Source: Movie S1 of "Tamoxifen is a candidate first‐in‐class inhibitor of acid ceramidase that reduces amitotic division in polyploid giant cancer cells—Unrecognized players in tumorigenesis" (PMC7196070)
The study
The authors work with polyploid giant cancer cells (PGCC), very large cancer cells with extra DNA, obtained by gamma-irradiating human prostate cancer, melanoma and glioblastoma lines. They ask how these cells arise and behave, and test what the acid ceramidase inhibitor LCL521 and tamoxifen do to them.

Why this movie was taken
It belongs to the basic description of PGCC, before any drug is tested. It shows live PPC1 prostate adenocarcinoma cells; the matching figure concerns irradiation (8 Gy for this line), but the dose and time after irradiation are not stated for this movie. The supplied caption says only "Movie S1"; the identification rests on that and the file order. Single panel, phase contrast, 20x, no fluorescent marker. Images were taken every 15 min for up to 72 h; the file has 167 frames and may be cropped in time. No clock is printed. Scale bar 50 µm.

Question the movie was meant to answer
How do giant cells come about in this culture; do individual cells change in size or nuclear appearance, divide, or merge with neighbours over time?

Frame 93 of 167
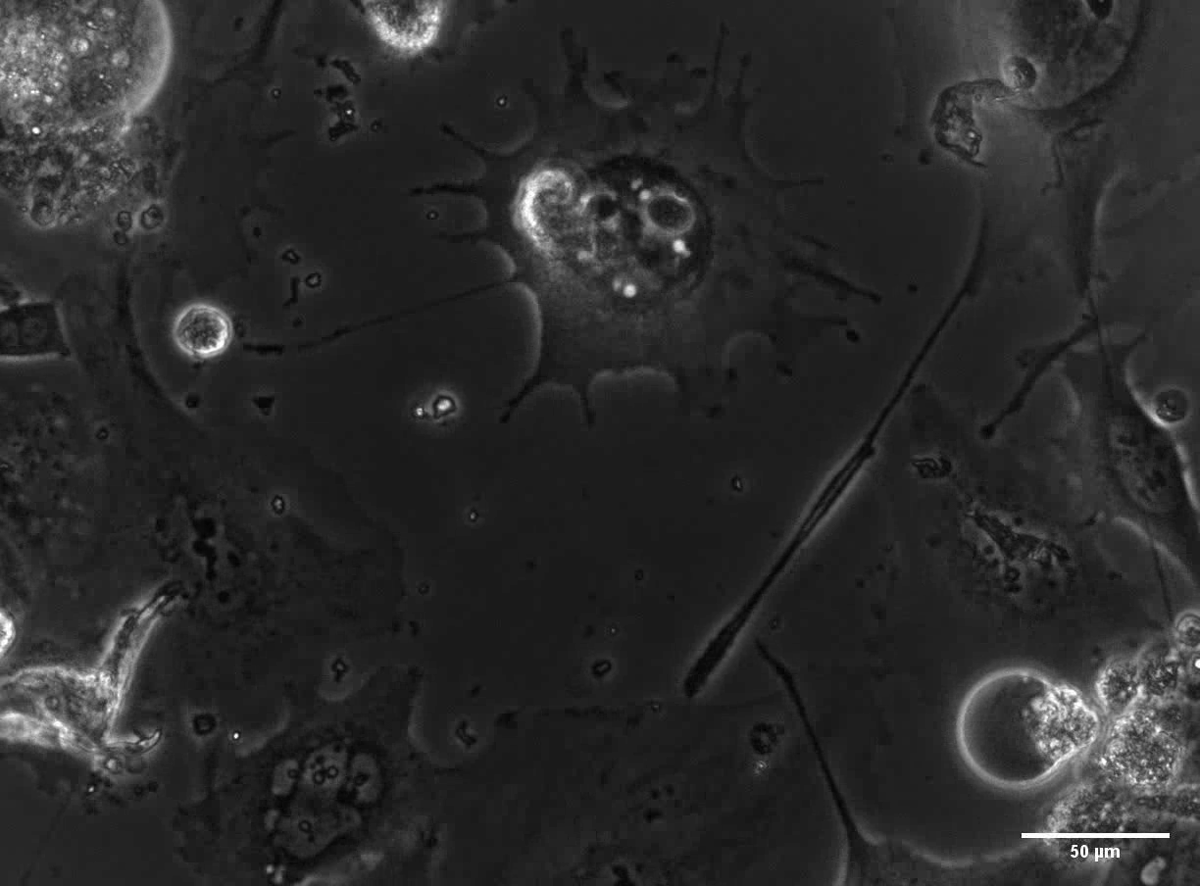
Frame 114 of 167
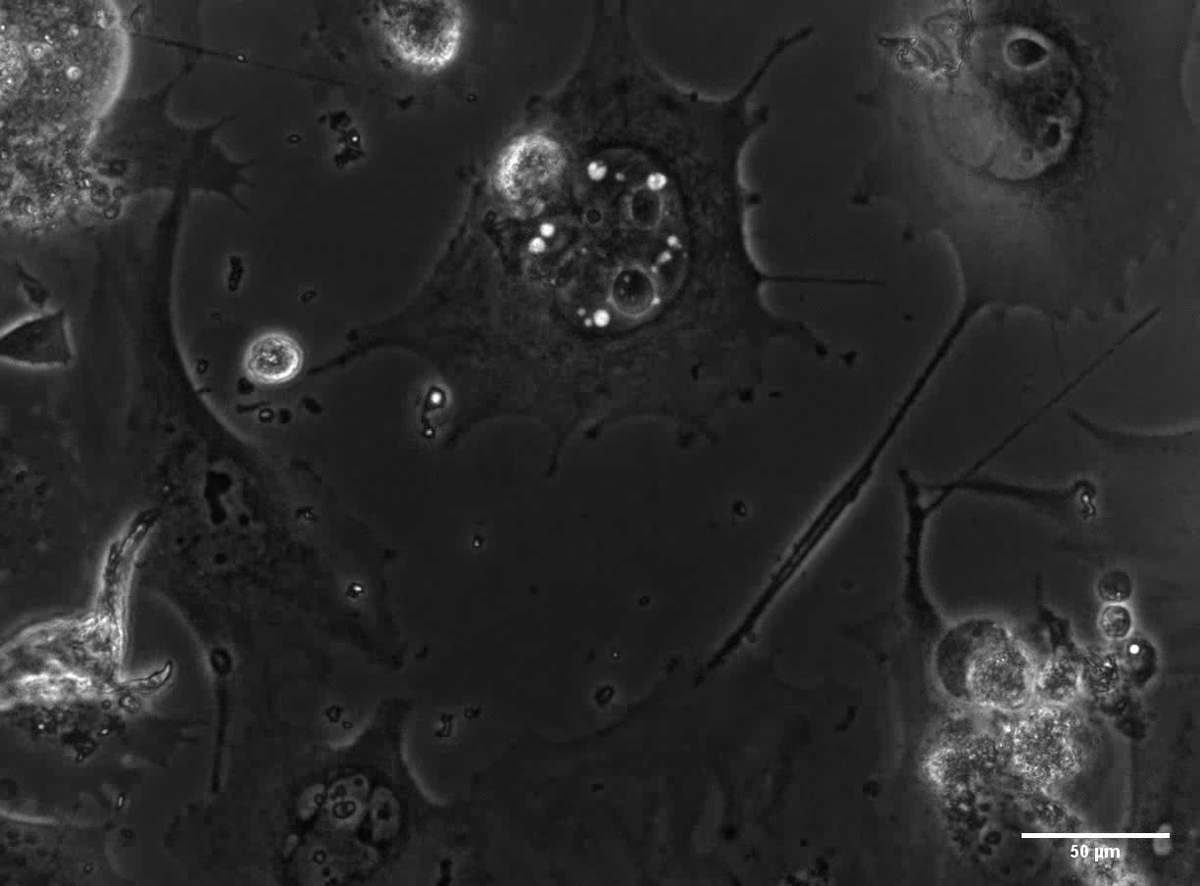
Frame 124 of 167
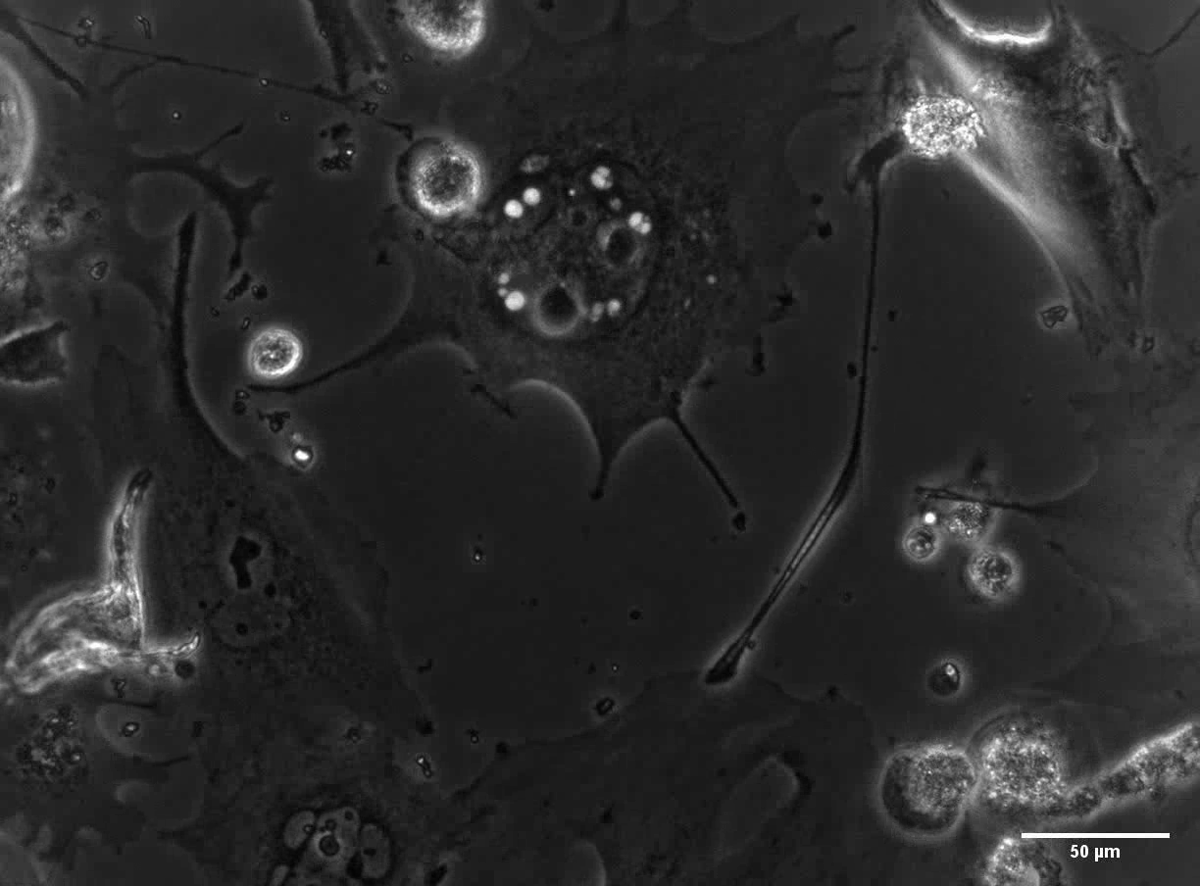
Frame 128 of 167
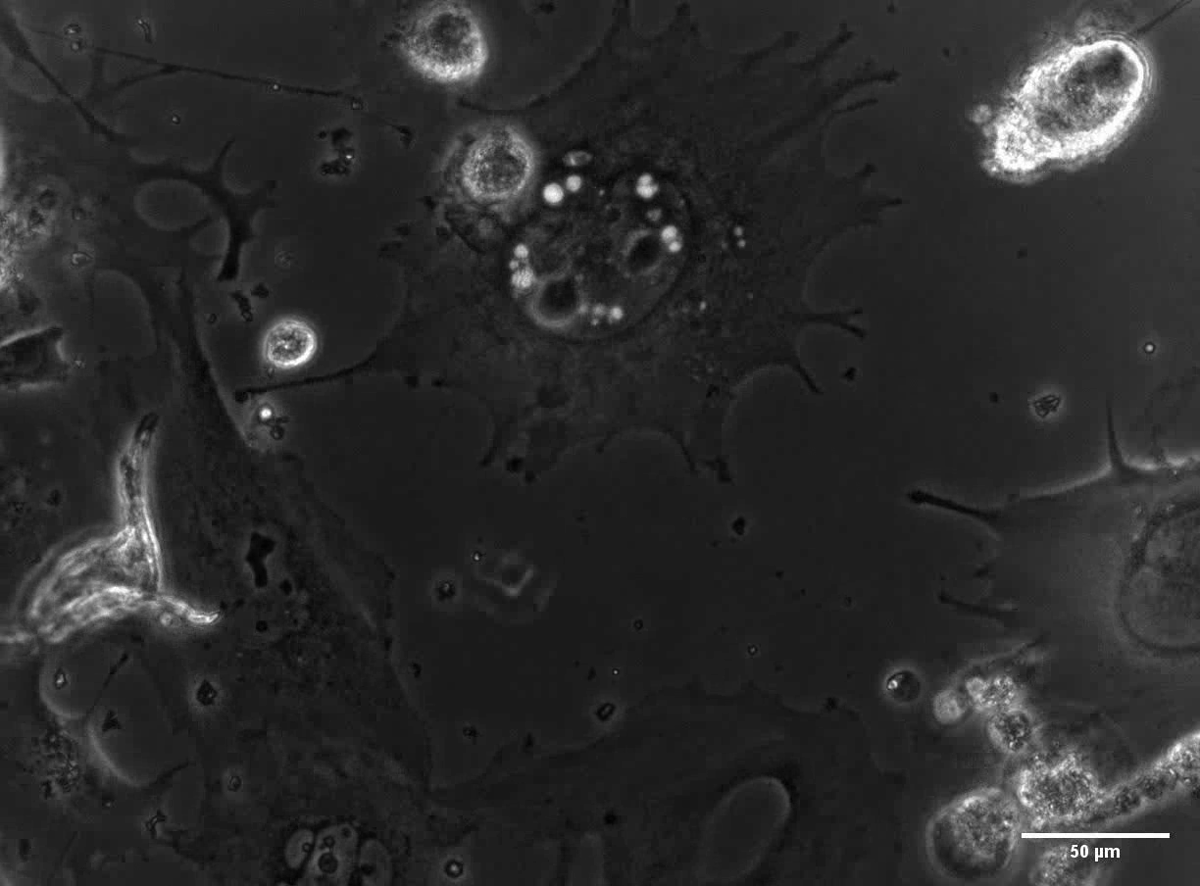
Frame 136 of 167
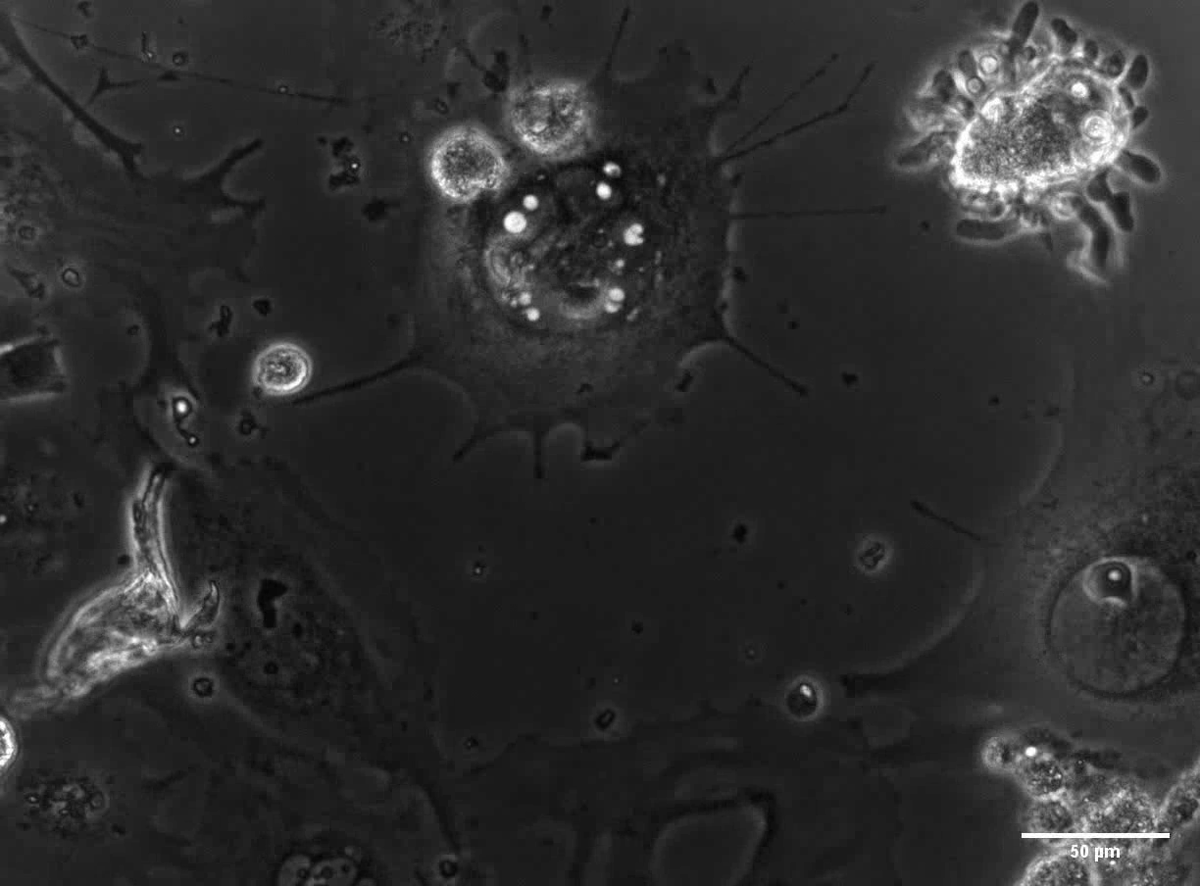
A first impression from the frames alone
Possible cell fusion, or re-joining of sister cells, giving two nuclei in one moving sheet. Seen: the newcomer crawls against or onto the daughter and their boundary is lost. Two nuclei then lie side by side and move together for about an hour, and both cells' tails end on one stalk and let go within the same 15 min. Inference: this is the only event in the movie that could turn separate cells into a larger binucleate one. The newcomer entered from outside the field, so it may be the sister. Reopening of an incomplete abscission would then be as likely as fusion of strangers, and the two mean different things for how giants arise. Stacked thin sheets remain a strong alternative.

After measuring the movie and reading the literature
Two daughter cells may re-join after division
In one case, about six hours after a cancer cell pinched in two, what is probably one daughter came back, its outer border with the other daughter vanished and their two nuclei moved off together, but without a membrane marker real merging cannot be told from one cell closely covering and pushing the other.

First, what could not be tested: there is no membrane marker, the field is too narrow to hold both daughters, and the pair leaves the field under debris. This is one event, in one pair of cells.

A cell at the right edge rounds up (frames 74-76), is drawn into two lobes with two dark chromatin masses at 77, and spreads as two sheets at 78. The left daughter carries a fibrous debris string near the old furrow. The right daughter's nucleus leaves the field after about 81, but edges of its sheet are seen until 91, and the 'newcomer' nucleus arrives behind them at 89-90. I infer that the newcomer is the sister.

Its scalloped bright front is plain up to 101 and gone at 102. The two nuclei close from 72 µm (frame 95) to 31 µm (102), then stay at 28.3, 28.3 and 26.5 µm at 103-105 while both travel 7-9 µm per frame. They abut by eye until 107. One outline carries both tails, which gather on one stalk and let go between 114 and 115. The first reader's description holds.

The meaning does not follow as easily. Overlapping edges were visible at this place before 101, and in one other meeting of cells (30-41) they persisted until the cells parted; that favours a shared cytoplasm. Against it, a straight dark line divides the nuclei at 103-107 (measured at 104-107), a faint arc lingers at 103, and the daughter's nucleus did not advance at 100-102 but moved off only once the newcomer reached it, as pushing would produce. An edge-profile measurement showed no clear fall. The ring nucleolus reappears beyond the debris, but no second nucleus is recognised with it. I put re-joining or fusion of any kind at 0.50, stacking at 0.45, and sister re-joining at 0.38. Mechanism is untested: the dark streak on the division axis may be a bridge remnant or a retraction fibre.

The paper does not report the event. It cites this movie for 'endoreplication rather than fusion' and adds a red/green mixing test, which would not register two daughters of one colour. One possible binucleate pair does not overturn its account of the main enlarging cell.

The kind of event is known. Asbestos-treated cells were filmed approaching and fusing 7 h into cytokinesis; heat-stressed pairs fuse; and a 1979 title, seen only in a reference list, already speaks of sister cells bridged before radiation-induced fusion. What is left is a plausible, unproven instance. Photoconverting a dye in one daughter and watching for transfer to the other would decide.

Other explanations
1. Stacking/close apposition, one cell sliding over or under the other and pushing its nucleus (0.45; about equal to the leading reading). For: straight dark line between nuclei; the debris string from the daughter overlies the newcomer's nucleus at 102 and is then swept to the right edge; arc at 103; the daughter nucleus stands still until the newcomer arrives; fate hidden. Against: no clear second sheet edge after 103; single contour and shared stalk.
2. Fusion of unrelated cells (0.12). For: the sister's nucleus was out of view at about 82-88. Against: continuity of the sheet edges from about 81 to 91.
3. Engulfment (0.03). Against: no vacuole, neither cell rounds, both nuclei remain flat and textured.
4. Video artefact (0.02). Against: frames continuous, small shifts; compression blocks cannot remove a bright edge and move two nuclei.

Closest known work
Nearest opened: PMC4891019 (passages read). Chrysotile-treated RPE-1: midbody and fibres in the bridge, 'after 7 h in cytokinesis, the cells approached and fused, generating one binucleated cell'; LC-HK2 after 3 h. Same: daughters approach and re-join hours after division, fibrous matter near the cleavage site. Differs: agent and cell types; there the midbody was followed. Left as new: only a possible, unproven instance in PPC1, in a movie cited against fusion.
PMC6721694 (passages read): heat-stressed cell pairs fuse (6.7% and 4.1%, against 0.2% and 0.4%). Its reference list names Sasaki & Hayashi 1979, 'A nuclear thread bridging the sister cells prior to radiation-induced cell fusion' (title only, not opened), so sister fusion after radiation is old.
PMC9957731 (passages read): daughter nuclei fail to form separate cells and fuse in giant cells; organoids.
PMC8334289 (passages read): lists fusion and cytokinesis failure as routes; cites Kaur 2015 on radiation-induced fusion in glioblastoma (title only).
PMC5343895 and PMC6199859, passages read: none on sister re-joining.

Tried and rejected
Automatic template tracking lost the ring at 103 and never held the newcomer before 102; its distances are discarded in favour of hand-guided positions checked by overlay, so the separations depend on my landmark choice. Edge profiles between the nuclei gave no clear fall in brightness when the border vanished, because debris and nuclear rims also peak; they do not support border loss, which rests on inspection. The ridge detector missed the line at 103 and gave weaker hits (6-11 grey levels) at 98-103 elsewhere. Following the pair past 115 failed: it leaves at the bottom edge.

